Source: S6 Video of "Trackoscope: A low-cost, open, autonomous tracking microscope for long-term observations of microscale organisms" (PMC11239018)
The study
The authors build a cheap microscope whose motorised XY stage moves the optics to keep a chosen organism in view, using image-based tracking, and test it on single-celled and small multicellular organisms.

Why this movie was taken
It shows the multicellular examples. After a title card, the caption lists a tardigrade (Hypsibius exemplaris, about 150 µm) in water in a plastic Petri dish, with body and legs marked by DeepLabCut (markerless pose-estimation software), and a brine shrimp nauplius (Artemia salina, 600-1000 µm). No fluorescent markers are used. The brine shrimp part is darkfield, played at 4x speed, with a 500 µm scale bar and a red clock apparently in seconds; its label says 4.5 minutes, but the clock reaches about 349. Beside it are plots of position (coloured by time) and speed. The view follows the animal, so apparent background motion can come from the moving optics. The tardigrade part's layout, scale and playback speed are not certain from the information available.

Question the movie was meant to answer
How do the tardigrade's legs and body move in the dish, and how does the brine shrimp nauplius swim when followed over minutes?

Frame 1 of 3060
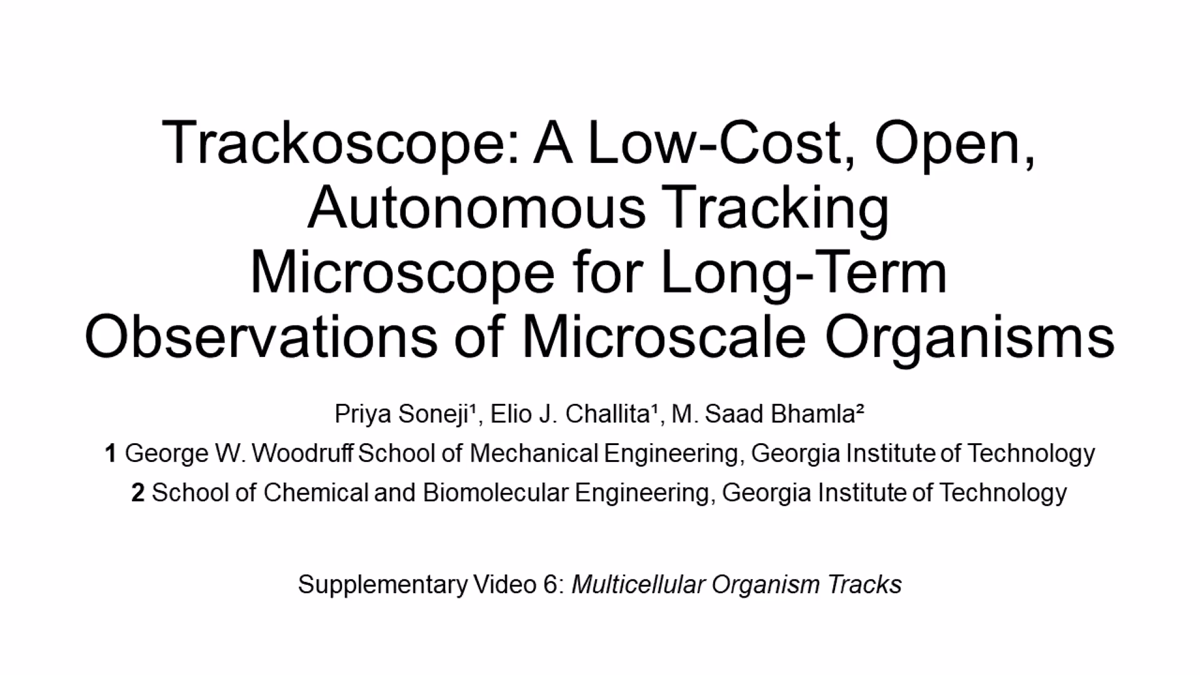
Two small animals that solve locomotion differently are about to be followed, but neither is visible yet: this opening frame is a title card announcing multicellular organism tracks, so it says nothing about their physiological state.

The tardigrade Hypsibius exemplaris, about 150 µm long, carries four pairs of stubby, clawed legs. In other work, the first three pairs step in coordinated sequences that walk the animal over a substrate; the rear pair differs in anatomy and in step timing but still joins the overall stepping pattern (PMC11410187), and is probably also used to hold on. Muscles pull on the cuticle against a fluid-filled body cavity, and segmental ganglia probably coordinate the legs. Smooth plastic may give the claws little purchase, so leg movement need not produce progress.

The Artemia salina nauplius, a 600-1000 µm larva, swims instead. Nauplii are known to row mainly with their large second antennae, whose setae spread on the power stroke and fold on recovery. At this size, viscous drag leaves little room for gliding, so instantaneous speed should rise and fall within each stroke. A single naupliar eye senses light and can bias heading.

The experiment asks how the tardigrade's legs and body move together, and how the nauplius's strokes add up to a path over minutes, which requires optics that keep pace with the animal.

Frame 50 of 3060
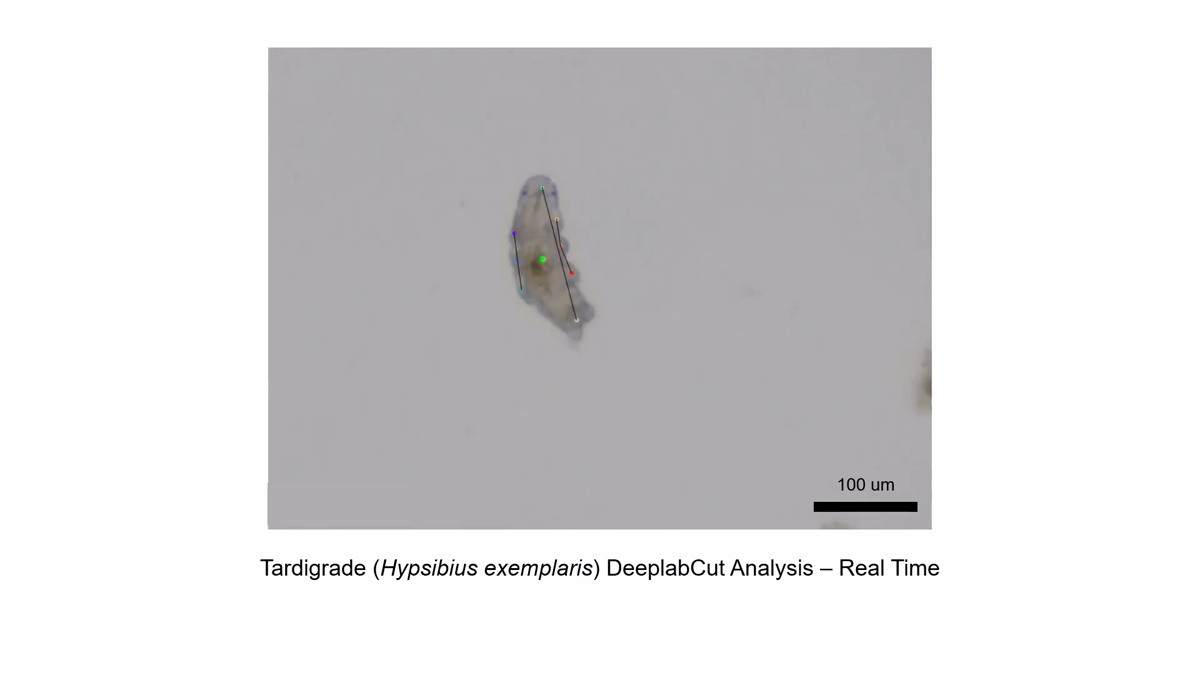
The tardigrade is now in view with its trunk bent: the midbody bows to one side of the tracked head-to-rear line, so the animal is probably shortening longitudinal muscles along the concave flank. Fluid pressure in the body cavity would keep the trunk from collapsing as it flexes. Stubby legs bulge clearly from that concave flank, while those opposite lie closer to the body outline, suggesting the two sides are at different step phases, though a slight roll of the animal could also hide legs. A single pose cannot establish stepping or turning.

Two dark eyespots identify the head, and the transparent cuticle reveals brownish midgut contents, probably digested algae. DeepLabCut marks the head, rear and three legs per side, the pairs expected to drive walking; a larger separate point over the midgut is probably the microscope's own tracking target rather than an anatomical mark. The caption says real time, so later leg movements can be read at their natural pace.

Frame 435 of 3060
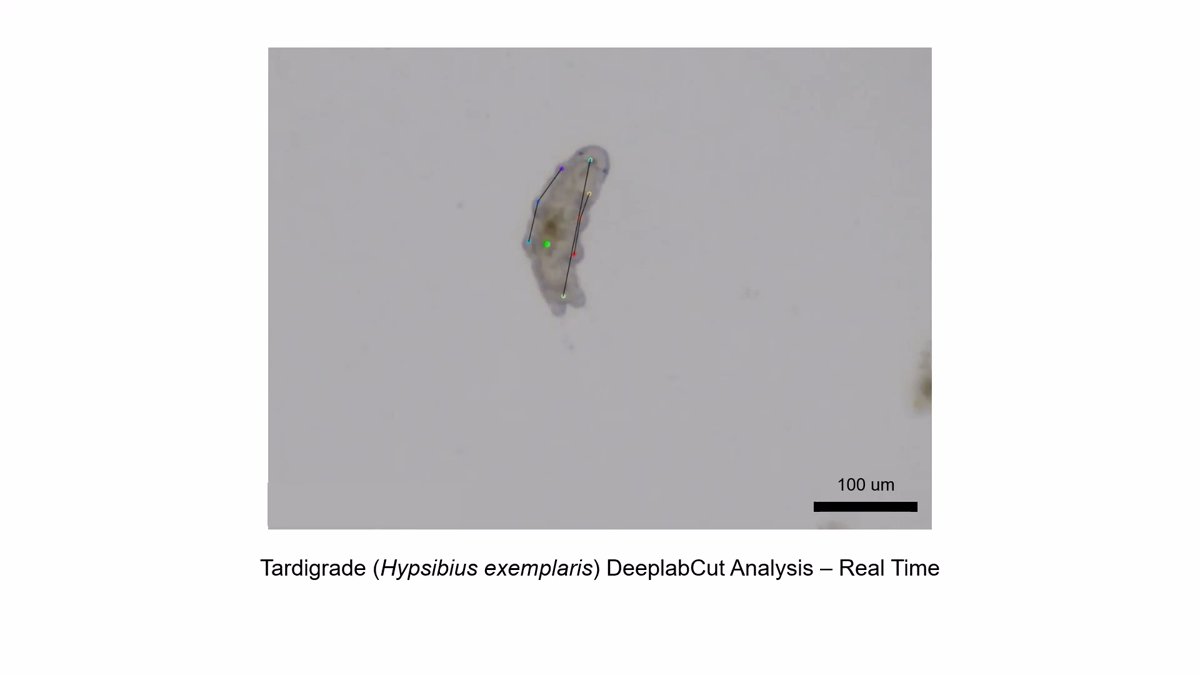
The tardigrade is straining against a hold at its rear, and then it gets free. At first it bends and recovers, folding sharply toward one flank, straightening, then swinging its head to the other side, while its rear stays put. These reversals suggest that longitudinal muscles on the two flanks take turns shortening, and they fit searching or pulling better than steady walking.

The head then advances and the trunk lengthens while a pale, tapered extension at the rear still reaches the same spot. Next the extension shortens, leaving a speck behind, and the rear follows forward, ending in two blunt hind legs. The extension was probably a fourth-pair leg gripping, or stuck to, the dish or a bit of debris, consistent with that pair's known role in holding on.

The surrounding debris barely shifts, so this small advance, well under a body length, belongs to the animal. Trunk legs change position on both sides, but these samples are too sparse to show a stepping order.

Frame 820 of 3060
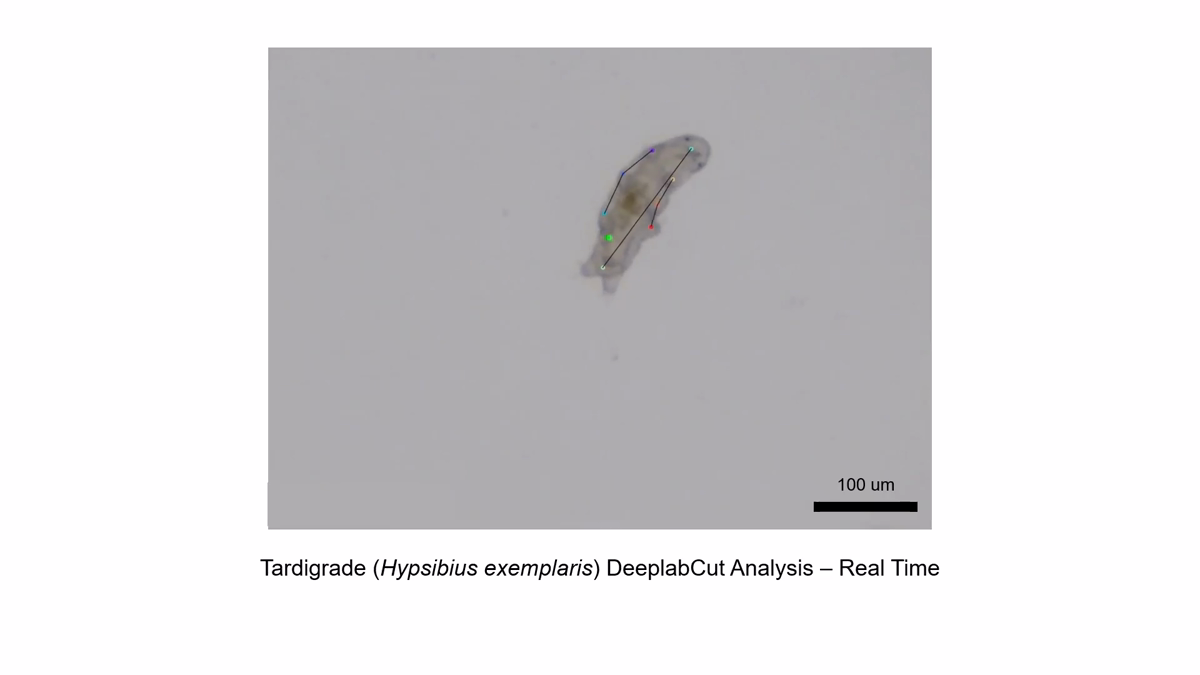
The tardigrade keeps crawling by fits and starts: its head ends about 60 µm and its body centre about 40 µm further on, a little over a fifth of its roughly 185 µm length, measured against the speck its rear left behind. It first curls its head toward one flank while both hind legs splay behind it as pale tapered stubs, which supports reading the earlier extension as one of them. The trunk then contracts abruptly to about 155 µm and those legs draw in, but the head retreats while the rear barely moves, so this contraction brings no progress by itself. Longitudinal muscles on both flanks probably shorten together here, and fluid pressure helps re-extend the trunk when they relax.

The head then advances beyond its earlier reach and the rear follows, as legs on the concave flank swing away from the trunk. The body straightens briefly, then bends toward the same flank with the hind legs extended again. This fits legs pulling the animal along while the hind pair alternately grips and releases, though claw contact is not visible. The view moves during this stretch, and the gain remains after allowing for that.

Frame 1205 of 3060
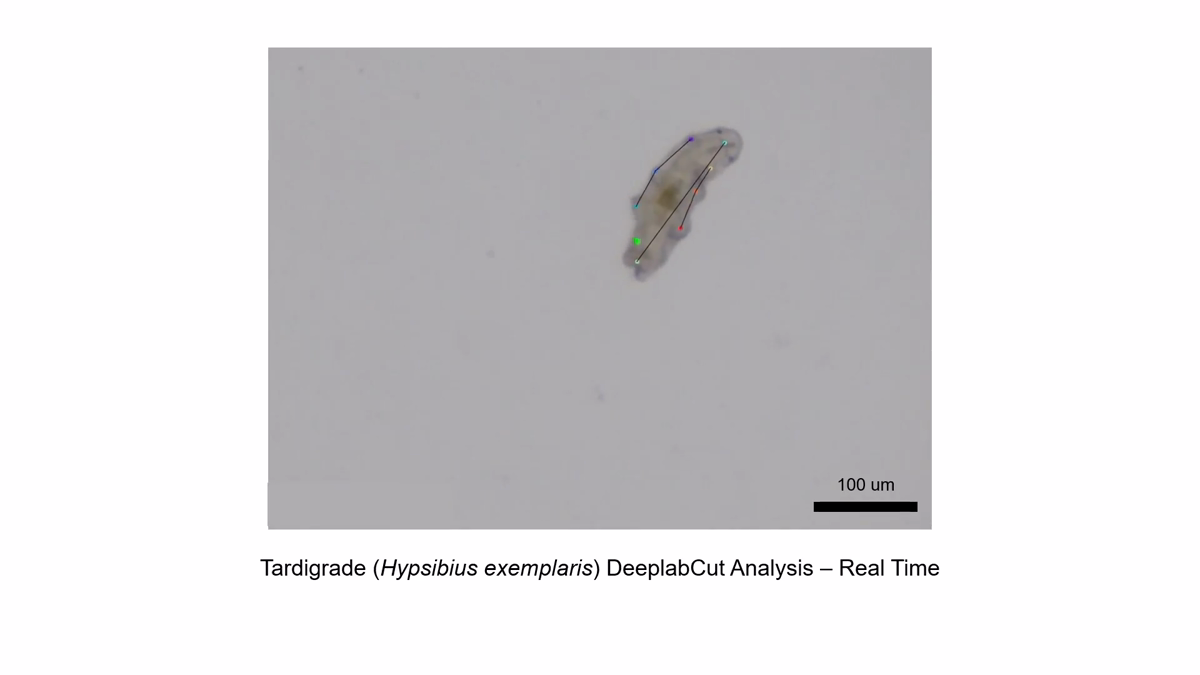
The tardigrade makes its clearest forward progress so far, advancing about 65 µm past the same speck, roughly a third of its body length, with head and rear gaining alike. It first curls further toward the flank already bent, with the front leg there reaching well out, then straightens while both hind legs stay splayed behind, the trunk stretched to about 205 µm.

The trunk then shortens to about 178 µm: the head slips back a little while the rear edges forward and one hind leg draws in. The head pushes out again, the other hind leg follows, and as they tuck the rear makes its largest advance before the trunk bends back toward its earlier flank.

The advance therefore probably combines leg pulling with a mild shorten-and-extend cycle of the trunk, in which longitudinal muscles draw the rear up and body-cavity pressure pushes the head out. Part of the shortening is just hind-leg withdrawal, so the two contributions cannot be separated. The late hind-leg withdrawal supports a brake-like grip and release, although these legs could simply trail until the body pulls them along. Leg order remains unresolved here.

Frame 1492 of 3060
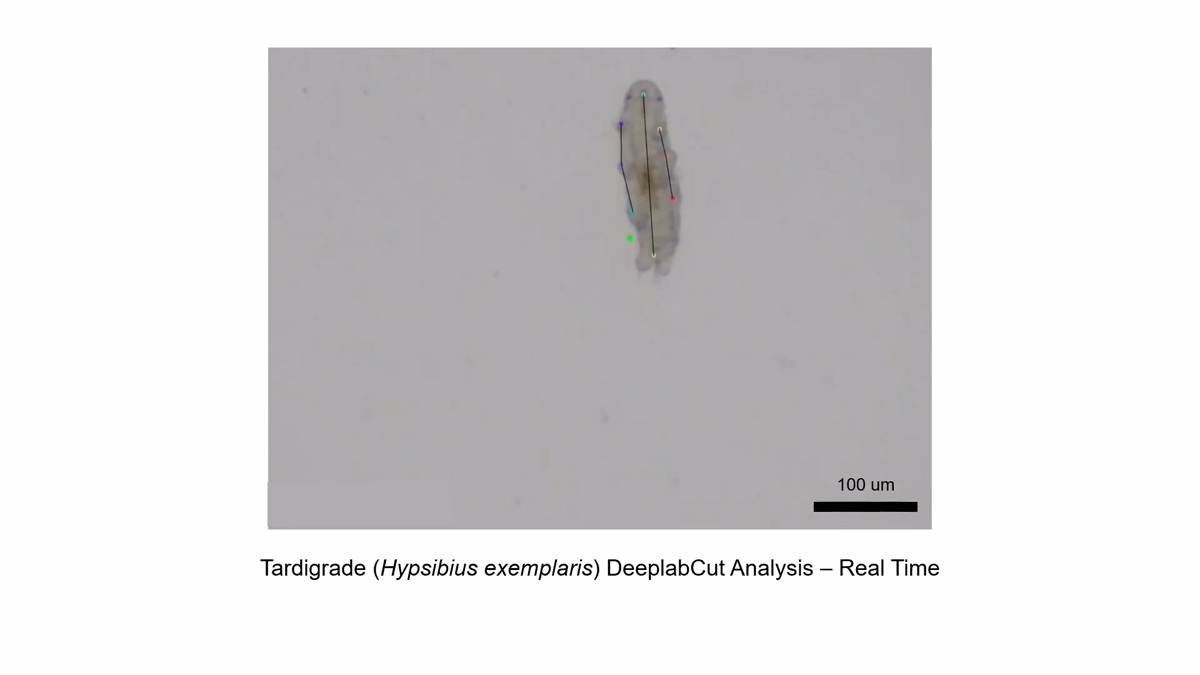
The tardigrade is now mainly turning. It pivots about its rear by roughly 40° away from the flank it had been bending toward, then stretches out along the new heading. The rear slips forward slightly, then nearly stops while the trunk shortens to about 170 µm and passes through an S-shaped bend, probably because longitudinal muscles shorten on opposite flanks at different levels. The head then swings across and the trunk straightens, reaching about 200 µm including the hind legs, the head leading. In other work, tardigrades often stop, compress posteriorly and then reorient before walking on (PMC11410187), which this sequence resembles.

The rear ends just about 28 µm further on, with both hind legs trailing side by side. This fits a hind pair that anchors while the front is re-aimed, though dragging is still possible.

On the outer flank of the turn the legs then swing in order: the third juts forward, then the second, then the front leg. This is one wave running from back to front, the direction usual in tardigrades and other panarthropods (PMC8427173). It gives the first stepping order seen here, but one wave on one side cannot establish a gait.

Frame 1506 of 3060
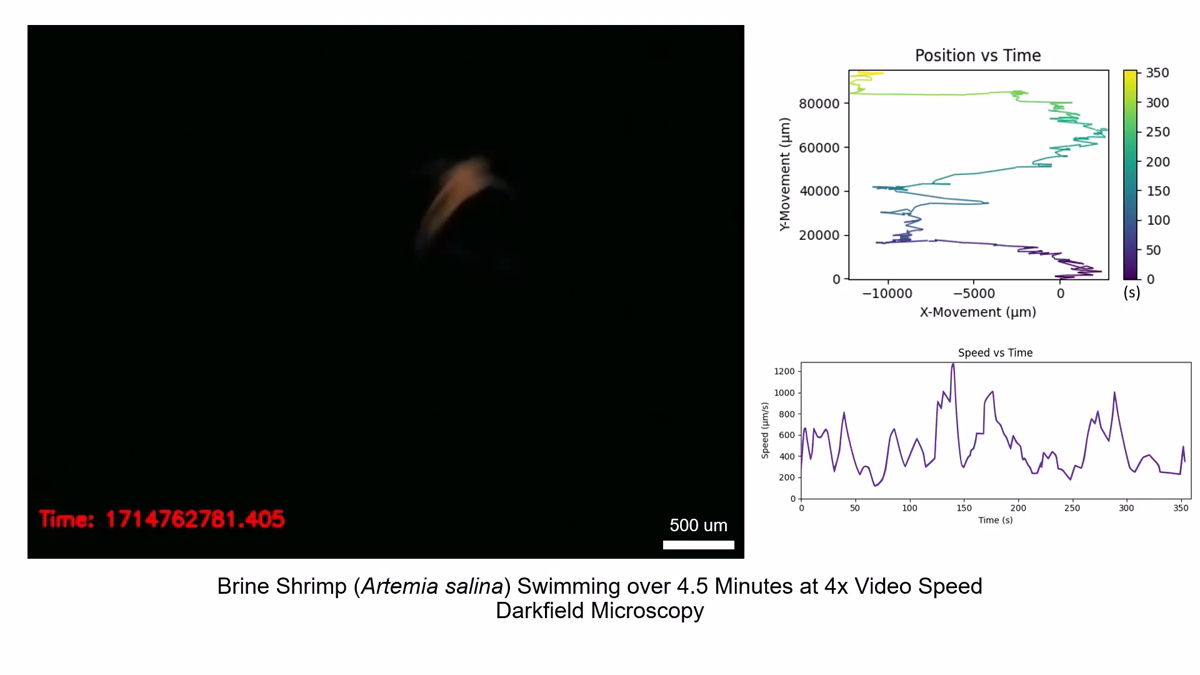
The subject is now the Artemia nauplius, a swimmer rather than a walker; the last tardigrade picture was a repeated still, so it says nothing about whether that animal had stopped. Scattered light shows a tapered body roughly 800 µm long, with faint, blurred arms spreading from its broader end. These are probably the second antennae, the main rowing limbs, though one blurred frame cannot show a stroke.

The plots already summarise the whole recording. The plotted position climbs about 95 mm along one axis while wandering within roughly 15 mm across it, and the unequal axes exaggerate its sideways turns. Plotted speed swings between about 120 and 1,280 µm/s, up to about 1.6 body lengths per second, probably as the larva varies stroke rate, stroke strength or how straight it swims.

Nauplii are known to beat several times per second, so this smoothed trace, varying over seconds to tens of seconds, cannot resolve strokes.

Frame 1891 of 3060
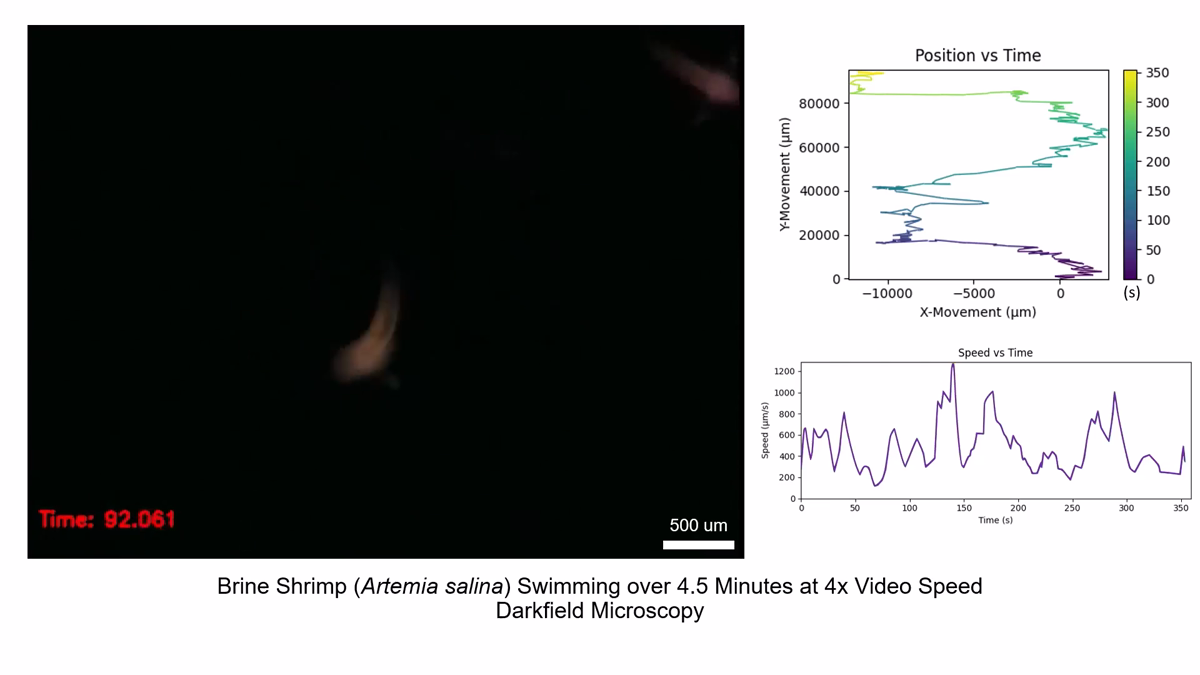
The nauplius is swimming with almost continuous reorientation. Its head typically points about 90° away from where it pointed only 1.4 s earlier, so heading is lost within a second or two and the larva must be looping or spinning between views. Antennae show at the rounded head end, supporting the earlier identification of the rowing limbs, and unequal left and right strokes probably drive the turning. The trunk is straight at some moments and curved at others, so flexion may help.

When heading steadies, travel increases. Between about 38 and 44 s the head keeps within a narrow range while the larva passes a round body, probably an unhatched cyst about 220 µm wide, covering about 3.5 mm at roughly 640 µm/s; the speed trace peaks near 800 µm/s at 39 s. Speed then falls to the recording's minimum, about 120 µm/s near 68 s. Through that slow phase the larva keeps turning but stays within about 2.6 mm of one small fragment, so it is circling on the spot rather than resting. Speed rebounds to about 650 µm/s by 85 s, so the slowing is reversible rather than exhaustion.

The slender trunk, longer than the head region, suggests a later metanauplius rather than a fresh hatchling. Similar larvae pass near 30 and 92 s, but turning continues with no larva in view, so encounters explain little of it.

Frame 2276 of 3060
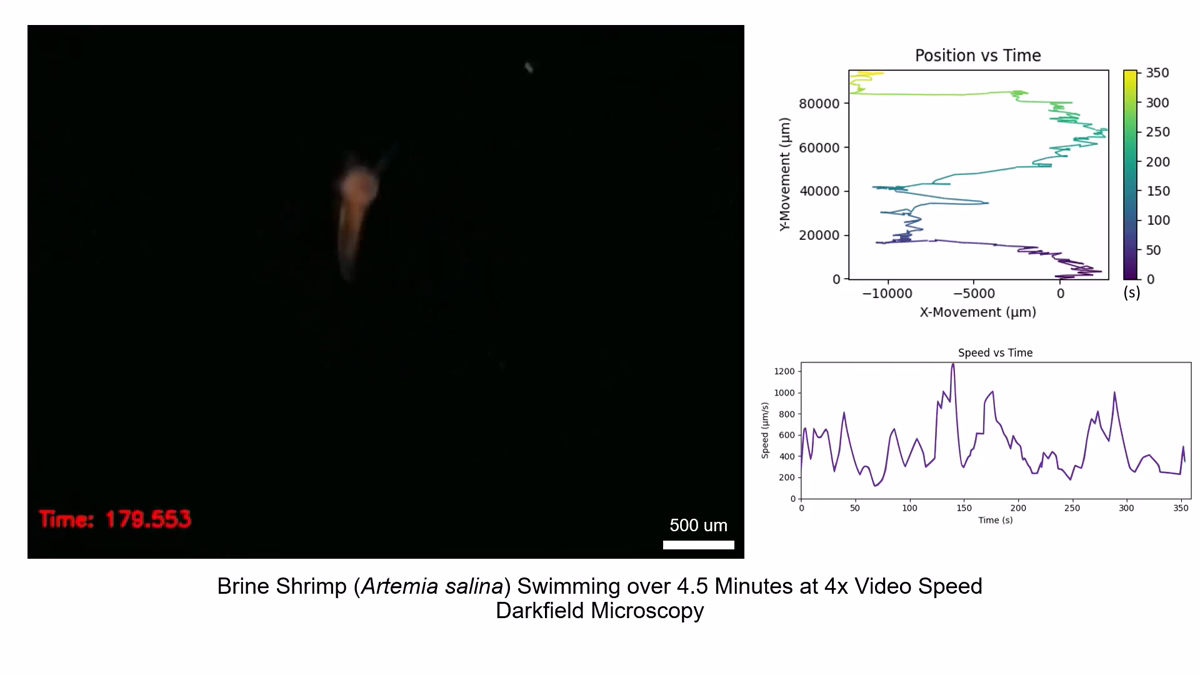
The nauplius now makes its fastest bursts of swimming, and the fastest comes when it briefly stops looping. Its plotted speed climbs from about 300 µm/s near 115 s to the recording's peak of roughly 1,280 µm/s near 140 s. From about 140 to 144 s the head holds almost one direction, within roughly 25°, whereas elsewhere in this stretch it usually points some 90° away within 1.4 s. Speed drops to about 300 by 150 s, then recovers to about 1,000 by 176 s.

This quick recovery argues against lasting fatigue. It suggests that the larva modulates both its antennal beating and how evenly the two sides pull, since balanced strokes would turn the same effort into straighter travel; stroke rate and amplitude cannot be separated here. The second antennae appear at different angles, spread sideways at 136 s but reaching more forward at 121 and 180 s, which fits different phases of rowing. The trunk is sometimes curved and sometimes straight, so bending may assist steering.

Other larvae pass at 129-140 s and again at about 152-166 s, yet the same rapid turning fills 110-126 s with none in view, so encounters alone are a weak explanation for it.

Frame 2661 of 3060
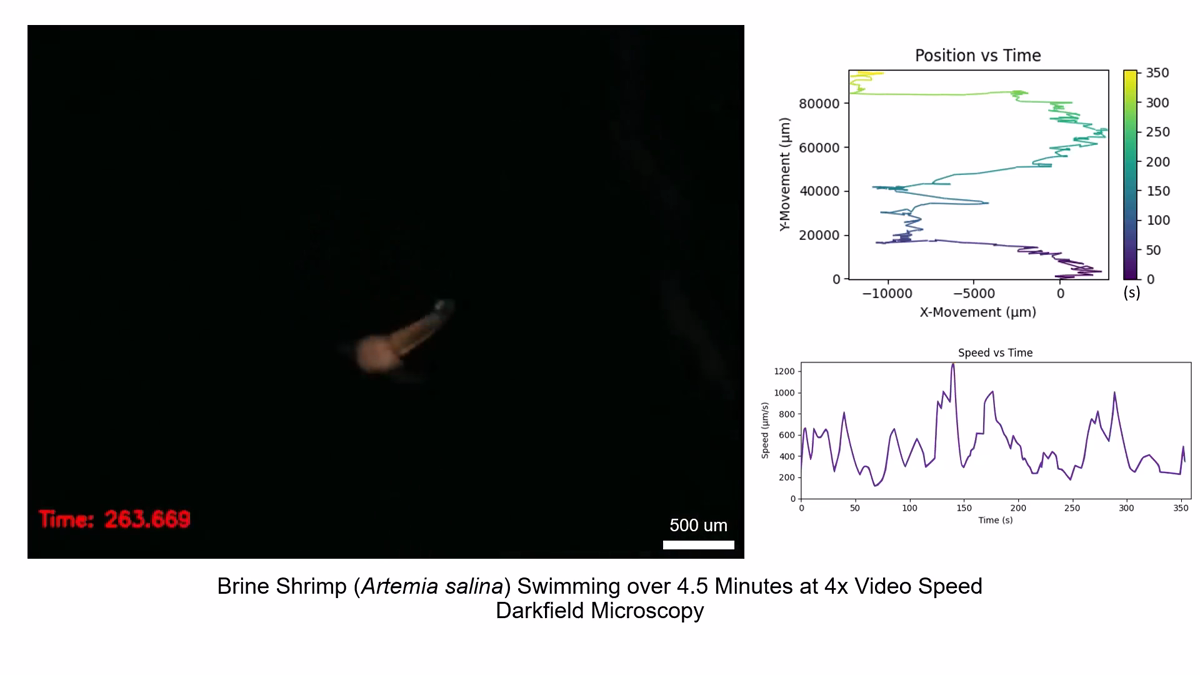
The larva slows and spends nearly 50 s looping around another, smaller larva before speeding up. Its plotted speed falls from about 1,000 µm/s near 176 s to about 240 near 215 s while its head keeps swinging by 90° or more within 1.4 s, so the slowing probably reflects weaker strokes, tighter looping or both. This decline begins long before the neighbour comes into view at about 215 s and so cannot be blamed on it.

The neighbour, about 570 µm against 800 µm, does not swim: its heading and posture stay the same for as long as it is seen, so it is resting, stuck or dead. The tracked larva stays within about 2.5 mm of it until about 264 s, and the bodies overlap near 226, 233, 236 and 243 s. They may have touched or simply lain at different depths. Speed bottoms near 180 µm/s at about 248 s, then climbs toward about 600, perhaps leaving the neighbour but equally its usual fluctuation.

This still neighbour also tests the plot: the larva shifts about 4 mm past it along the long axis, while plotted position climbs about 12 mm. Drift shared by both animals or calibration could account for the rest.

From about 230 s a bright speck sits at the tail tip, probably debris stuck there or faecal material. The trunk margin is smooth, with no limb buds resolved.

